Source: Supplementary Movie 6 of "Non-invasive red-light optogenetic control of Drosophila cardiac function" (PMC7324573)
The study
The authors express light-sensitive opsins in the heart of Drosophila (24B-GAL4 driver), shine red light (617 nm LED) on intact animals at several developmental stages, and record the heart at the same time by optical coherence microscopy (OCM).

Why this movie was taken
It tests the opsin NpHR (halorhodopsin) in one early pupa (UAS-NpHR; 24B-GAL4). Continuous red light is given for 10 s, after about 10 s without light; the frames carry no light on/off label. Top: label-free OCM cross-section through the heart region, with grey levels showing back-reflected near-infrared light, not a fluorescent marker; no structure is labelled. Scale bars 20 µm in both directions. Bottom: a trace drawn as the movie plays, 'Dimension-Z (µm)' (heart size along the depth axis) against time in s; a red mark shows the current point. The time axis runs from 0 to about 31.5 s. OCM images were acquired at about 130 per s, but the movie holds only about 341 distinct frames.

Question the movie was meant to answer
Does red light affect the beating of the heart in an NpHR early pupa, and if so, how and when?

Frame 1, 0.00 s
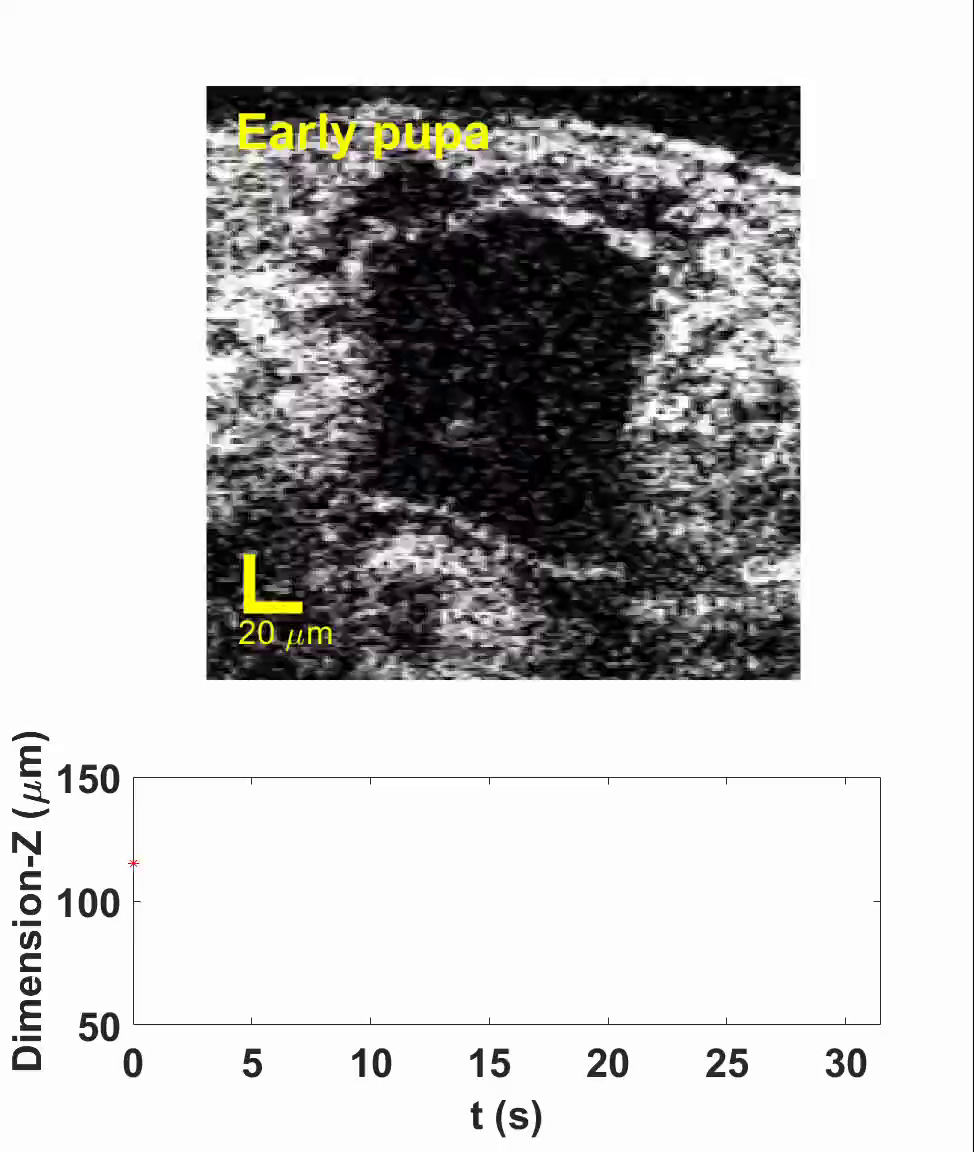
The heart of this early pupa is a muscular tube, the dorsal vessel, lying just under the dorsal body wall and seen here in cross-section. Its wall is a thin layer of cardiomyocytes, visible as a fine reflective line arching over the dark lumen. The lumen is dark because hemolymph scatters little near-infrared light. The strongly scattering tissue on both sides is probably fat body; the rounded mass beneath could be gut or more fat.

In Drosophila the beat is myogenic: cardiomyocytes depolarize, calcium enters and is released from internal stores, and the contracting wall squeezes hemolymph along the tube. Relaxation, helped by elastic suspension, reopens it. 24B-GAL4 drives expression in muscle, including heart. NpHR is a light-driven pump that carries chloride into the cell, so red light should hyperpolarize the cardiomyocytes and hold them below firing threshold. If enough NpHR is active, beating should slow or stop with the heart relaxed, then resume in darkness.

At this moment, before the scheduled light, the lumen is wide open, with a depth of about 115 µm on the trace. This fits a relaxed, filled heart (diastole), but a single time point cannot establish the phase or show that the heart is beating.

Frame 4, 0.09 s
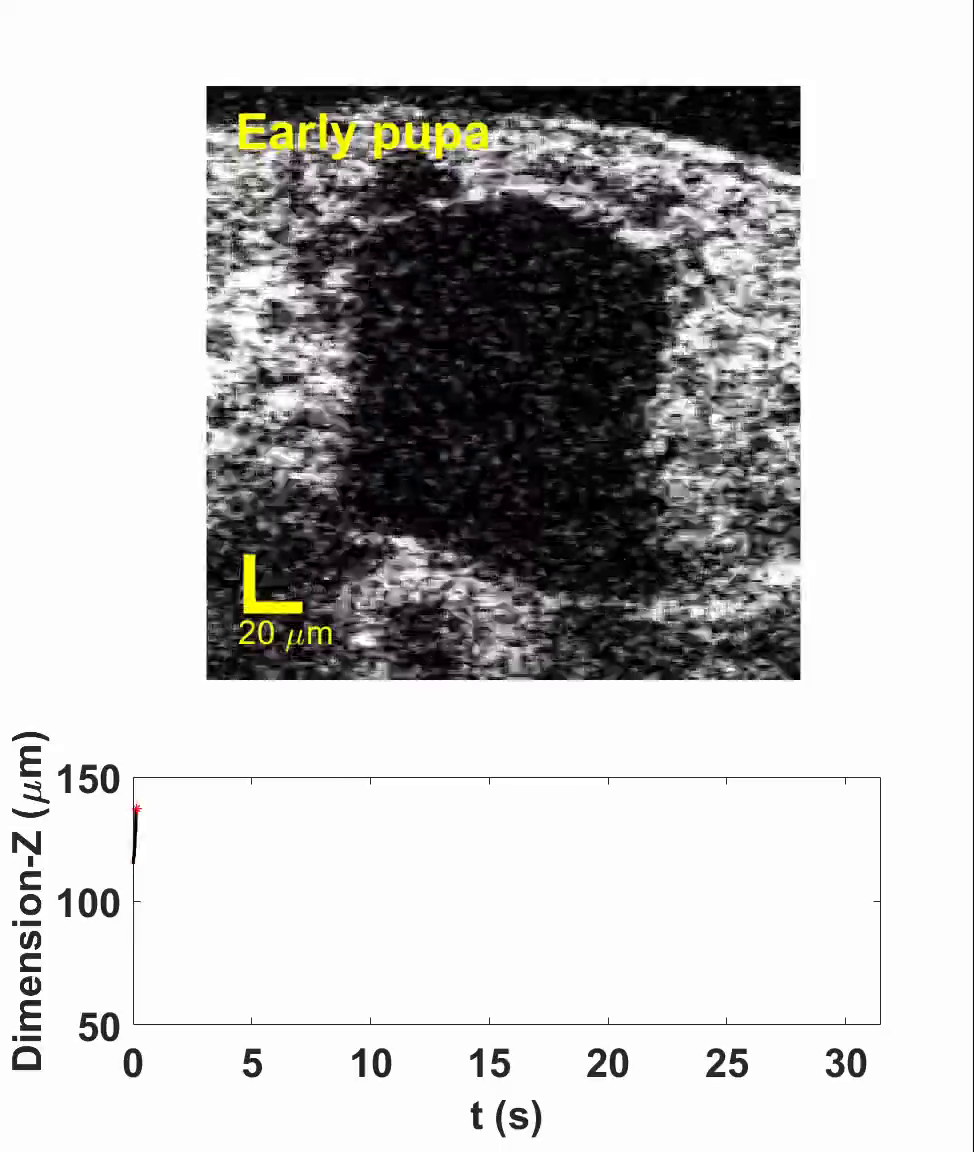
The heart is relaxing and filling, so its wall moves. In roughly 0.1 to 0.2 s on the trace's axis, its depth rises from about 115 to 137 µm. The dorsal wall lifts toward the body wall, the ventral wall comes down against the rounded mass beneath, closing the gap between them, and the sides spread too. Because opposite walls separate while the body surface stays nearly still, the tube itself is widening rather than the animal shifting.

The cardiomyocytes are probably lowering their cytosolic calcium, largely by pumping it back into the sarcoplasmic reticulum through SERCA, so crossbridges release. Elastic suspension, including the alary muscles, can then pull the tube open and draw in hemolymph.

My earlier reading of a relaxed, filled heart was premature: the heart was still expanding. This happens before the scheduled light, so NpHR should be inactive and the expansion belongs to baseline activity, though one expansion gives no rate.

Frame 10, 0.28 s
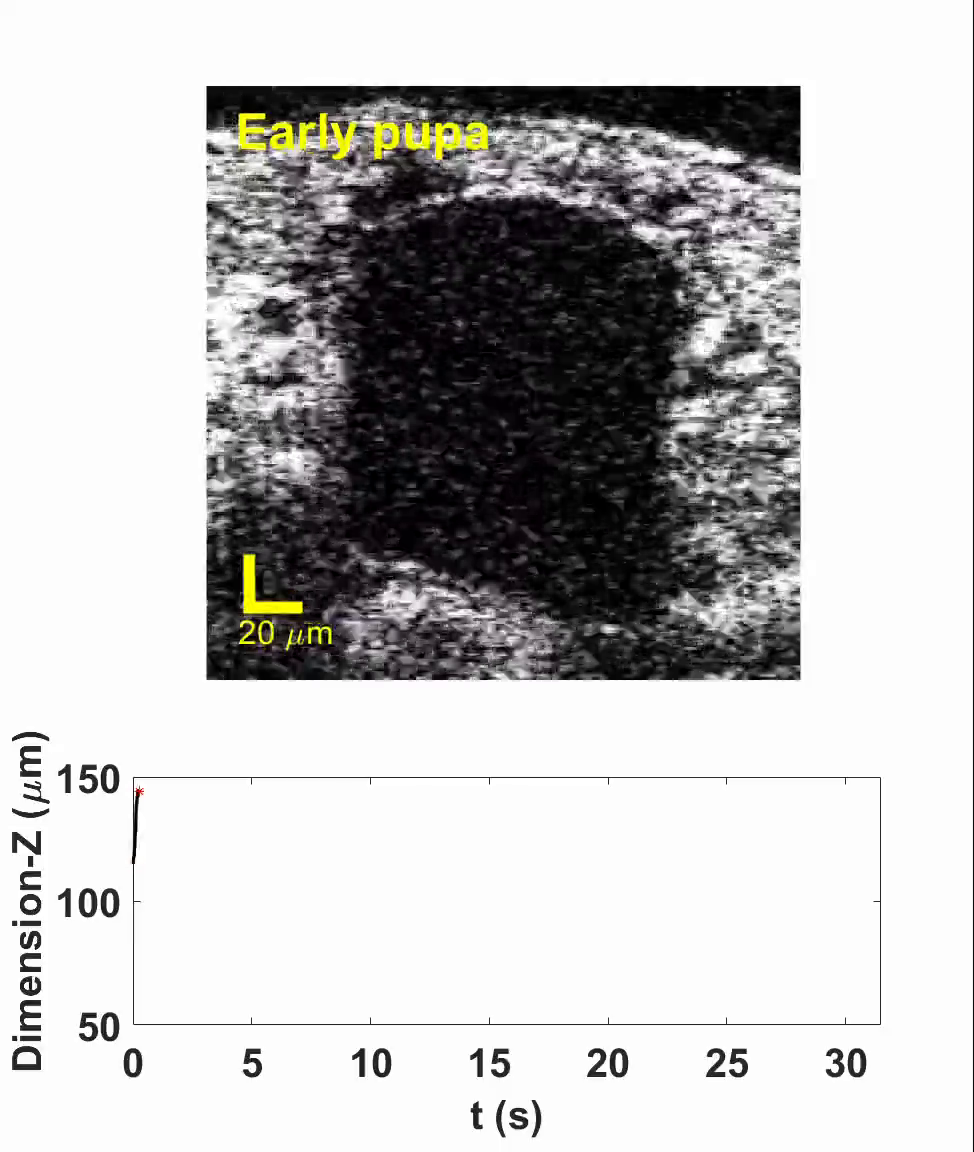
The heart is finishing its expansion and approaching its fullest size. Its depth rises from about 137 to 145 µm, but most of that gain comes early and the trace then levels off, whereas the previous step added about 22 µm. The dorsal wall now barely moves beneath the body wall. The added depth comes mainly from the ventral side, where the lumen floor sinks and the rounded mass moves deeper with it, while one side wall also shifts outward.

The slowing suggests that active tension has mostly gone from the cardiomyocytes, leaving the outward pull of the suspension and the pressure of incoming hemolymph nearly balanced by passive wall stretch. The tissue beneath probably yields more easily than the cuticle-backed dorsal side, so late filling goes ventrally. The mass could be moving on its own, but the simultaneous sideways spread favors displacement by the heart. This looks like late diastole, still before the scheduled light; no contraction has been seen yet.

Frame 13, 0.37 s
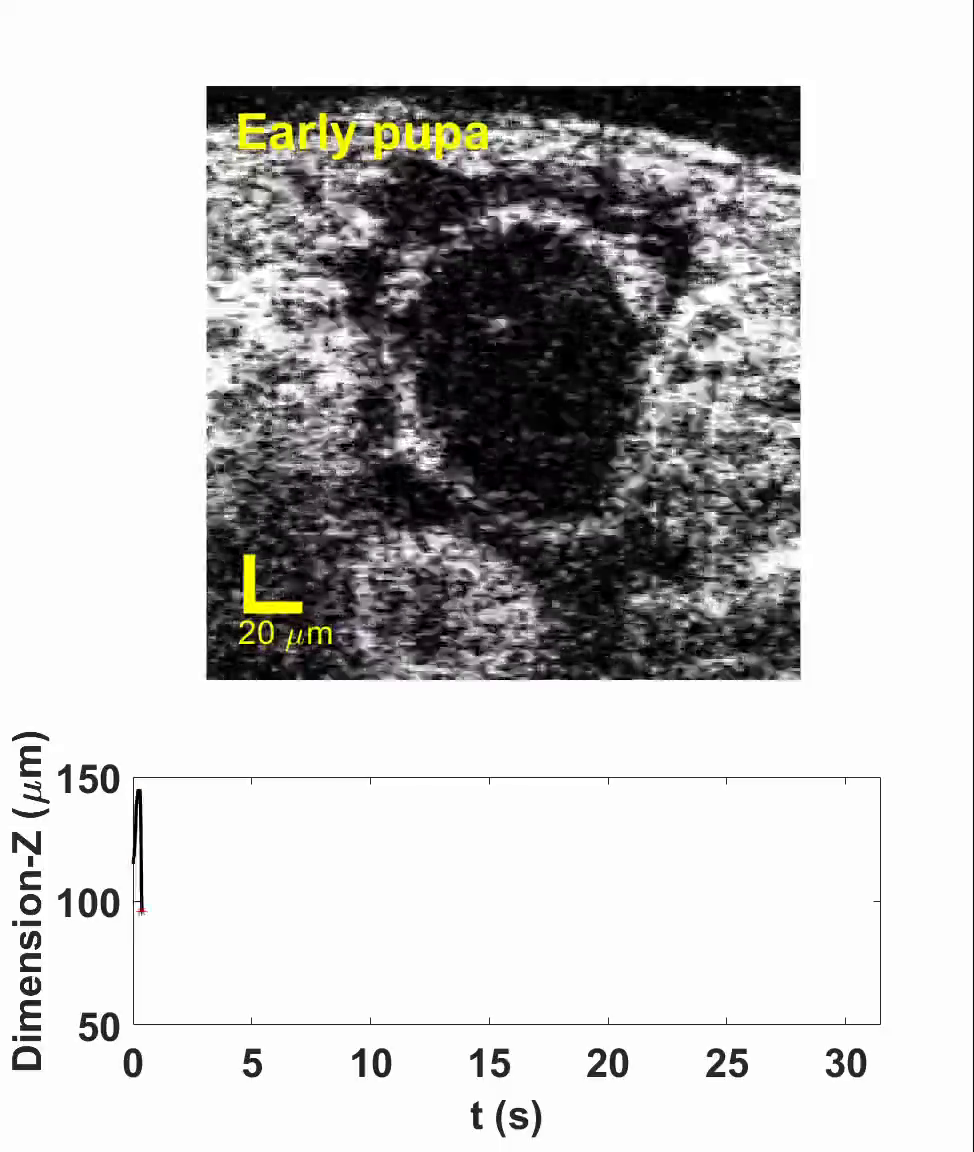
The heart now contracts, the first systole seen here. Its depth drops from about 145 to 96 µm in roughly 0.1 s, faster than it filled, and its sides draw inward too, so the lumen loses roughly half its cross-section. The body surface stays nearly still, which rules out a shift of the animal. The ventral wall travels farthest, while the dorsal wall descends only slightly, probably because it is held close to the cuticle.

An action potential has probably raised cytosolic calcium, engaging crossbridges in the circular myofibrils. The wall now appears as a thicker, more continuous ring, as expected when cardiomyocytes of constant volume shorten around the tube. Dark spaces open outside it, probably filled with hemolymph, and the rounded mass below rises less than the heart floor, which supports displacement by the heart.

Expelled hemolymph must move along the tube, though this section cannot show its direction. This is still baseline, before the scheduled light.

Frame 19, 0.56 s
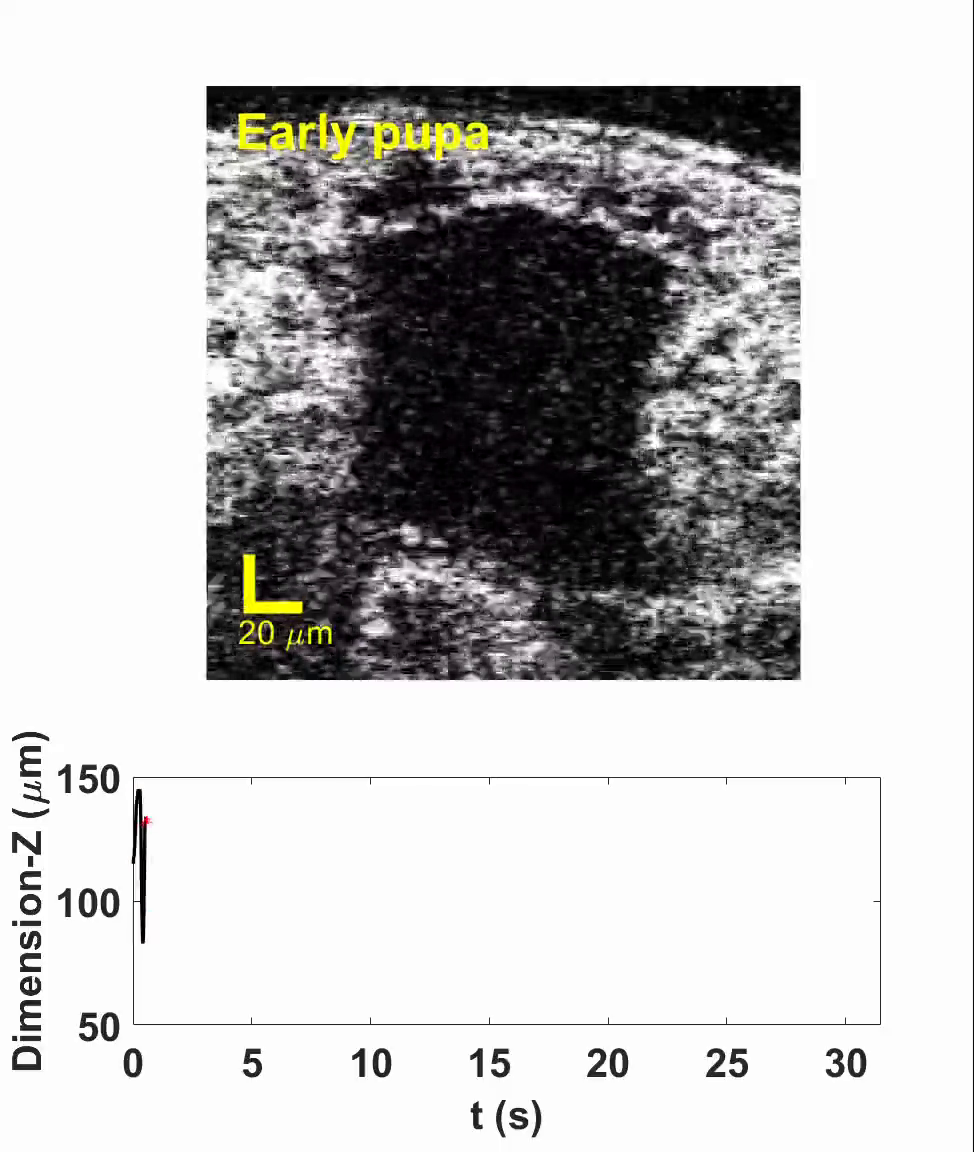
The heart completes its contraction and springs open again, so this is a full beat without light. The trace bottoms near 83 µm, about 43% below the previous peak, and the sides also draw in. In roughly 0.1 s the depth then rebounds to about 130 µm, but afterwards gains only a few micrometres, reaching about 133 µm. The spaces flanking the tube close as its sides push back against the neighbouring tissue, and its floor sinks toward the rounded mass.

The rapid phase probably combines calcium removal and crossbridge release with recoil of the suspension stretched during systole, drawing hemolymph back in. As that recoil is spent, slower filling takes over, though the heart is still short of its earlier 145 µm.

The trace rises through 115 µm at the start and again near 0.45 s, giving a provisional rate of about 2 beats per second. That is the baseline NpHR would have to slow or stop.

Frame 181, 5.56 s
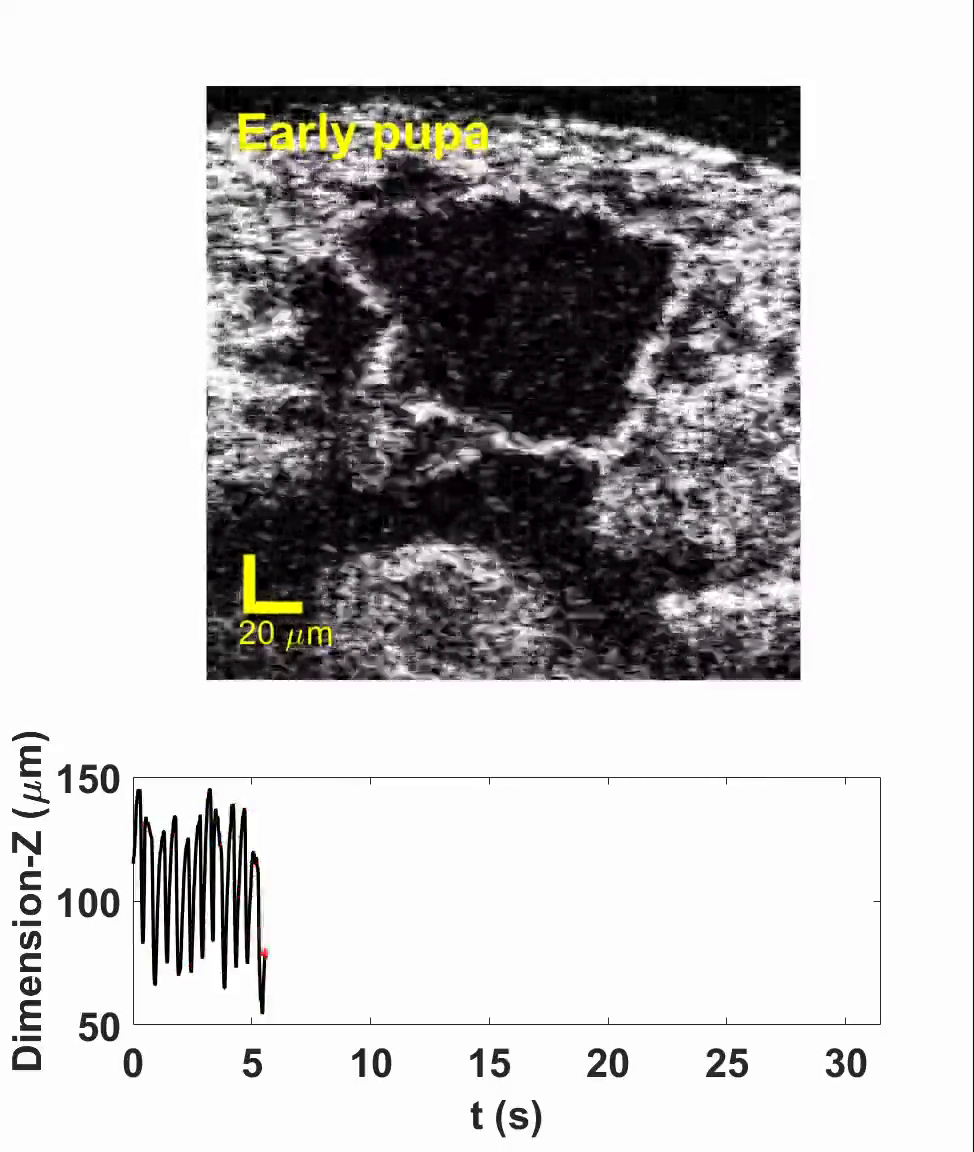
The heart keeps beating in the dark without failure: eleven trace minima fall between about 0.4 and 5.4 s, giving roughly 2 beats per second and confirming the provisional rate. The strength of individual beats varies, with end-diastolic depth ranging from about 119 to 145 µm and end-systolic depth from about 54 to 84 µm, so a single odd beat under light would not prove NpHR action.

The latest beat is the clearest example. The heart fills only to about 119 µm, holds near there for roughly 0.15 s, then empties to the smallest depth so far. Greater stretch cannot explain this strong contraction; the slightly longer interval may have let the sarcoplasmic reticulum reload more calcium, though a shift of the heart along its axis could also alter the section.

It is now refilling, near 78 µm. The angular wall suggests the suspension pulls at discrete attachment points, and the hemolymph-like spaces around the tube remain open.

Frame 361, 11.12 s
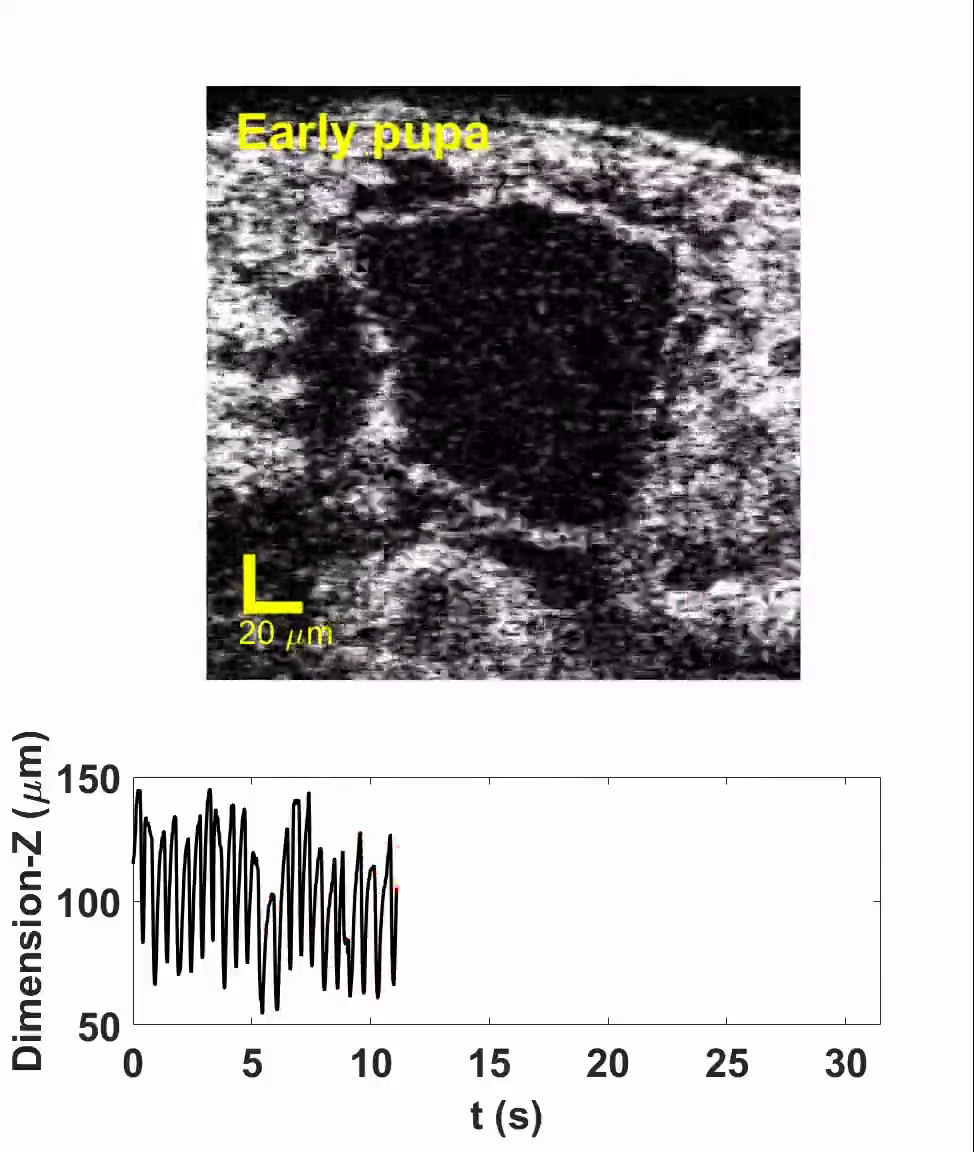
The heart is still beating in the dark: no light marker has appeared yet, so everything up to this moment is baseline. About ten more contractions follow the 5.4 s minimum, roughly 1.8 per second. Filling collapses to about 103 µm near 5.9 s, recovers to 144 µm by 7.4 s, then mostly reaches 114 to 127 µm, while end-systolic depth settles near 61 to 66 µm. Altered filling or a shifted section probably explains this smaller working size; NpHR cannot, without light.

Small bright bodies appear in the lumen between about 8 and 10 s and change place from frame to frame, probably hemocytes carried by the hemolymph. Near 8.9 to 9.0 s the trace drops to about 83 µm, yet the lumen is still wide open with such bodies inside it, so that dip is a measuring error; the real contraction comes just after, near 9.1 s.

In the latest beat, filling slows near 107 to 109 µm, then rises to about 127 µm, perhaps as hemolymph arrives from elsewhere in the tube. The wall then contracts forcefully into a thick ring near 66 µm at about 11.0 s and springs back to 105 µm. The last two intervals, about 0.6 to 0.65 s, are slightly long but close to earlier dark ones, so light must produce a much longer gap to count.

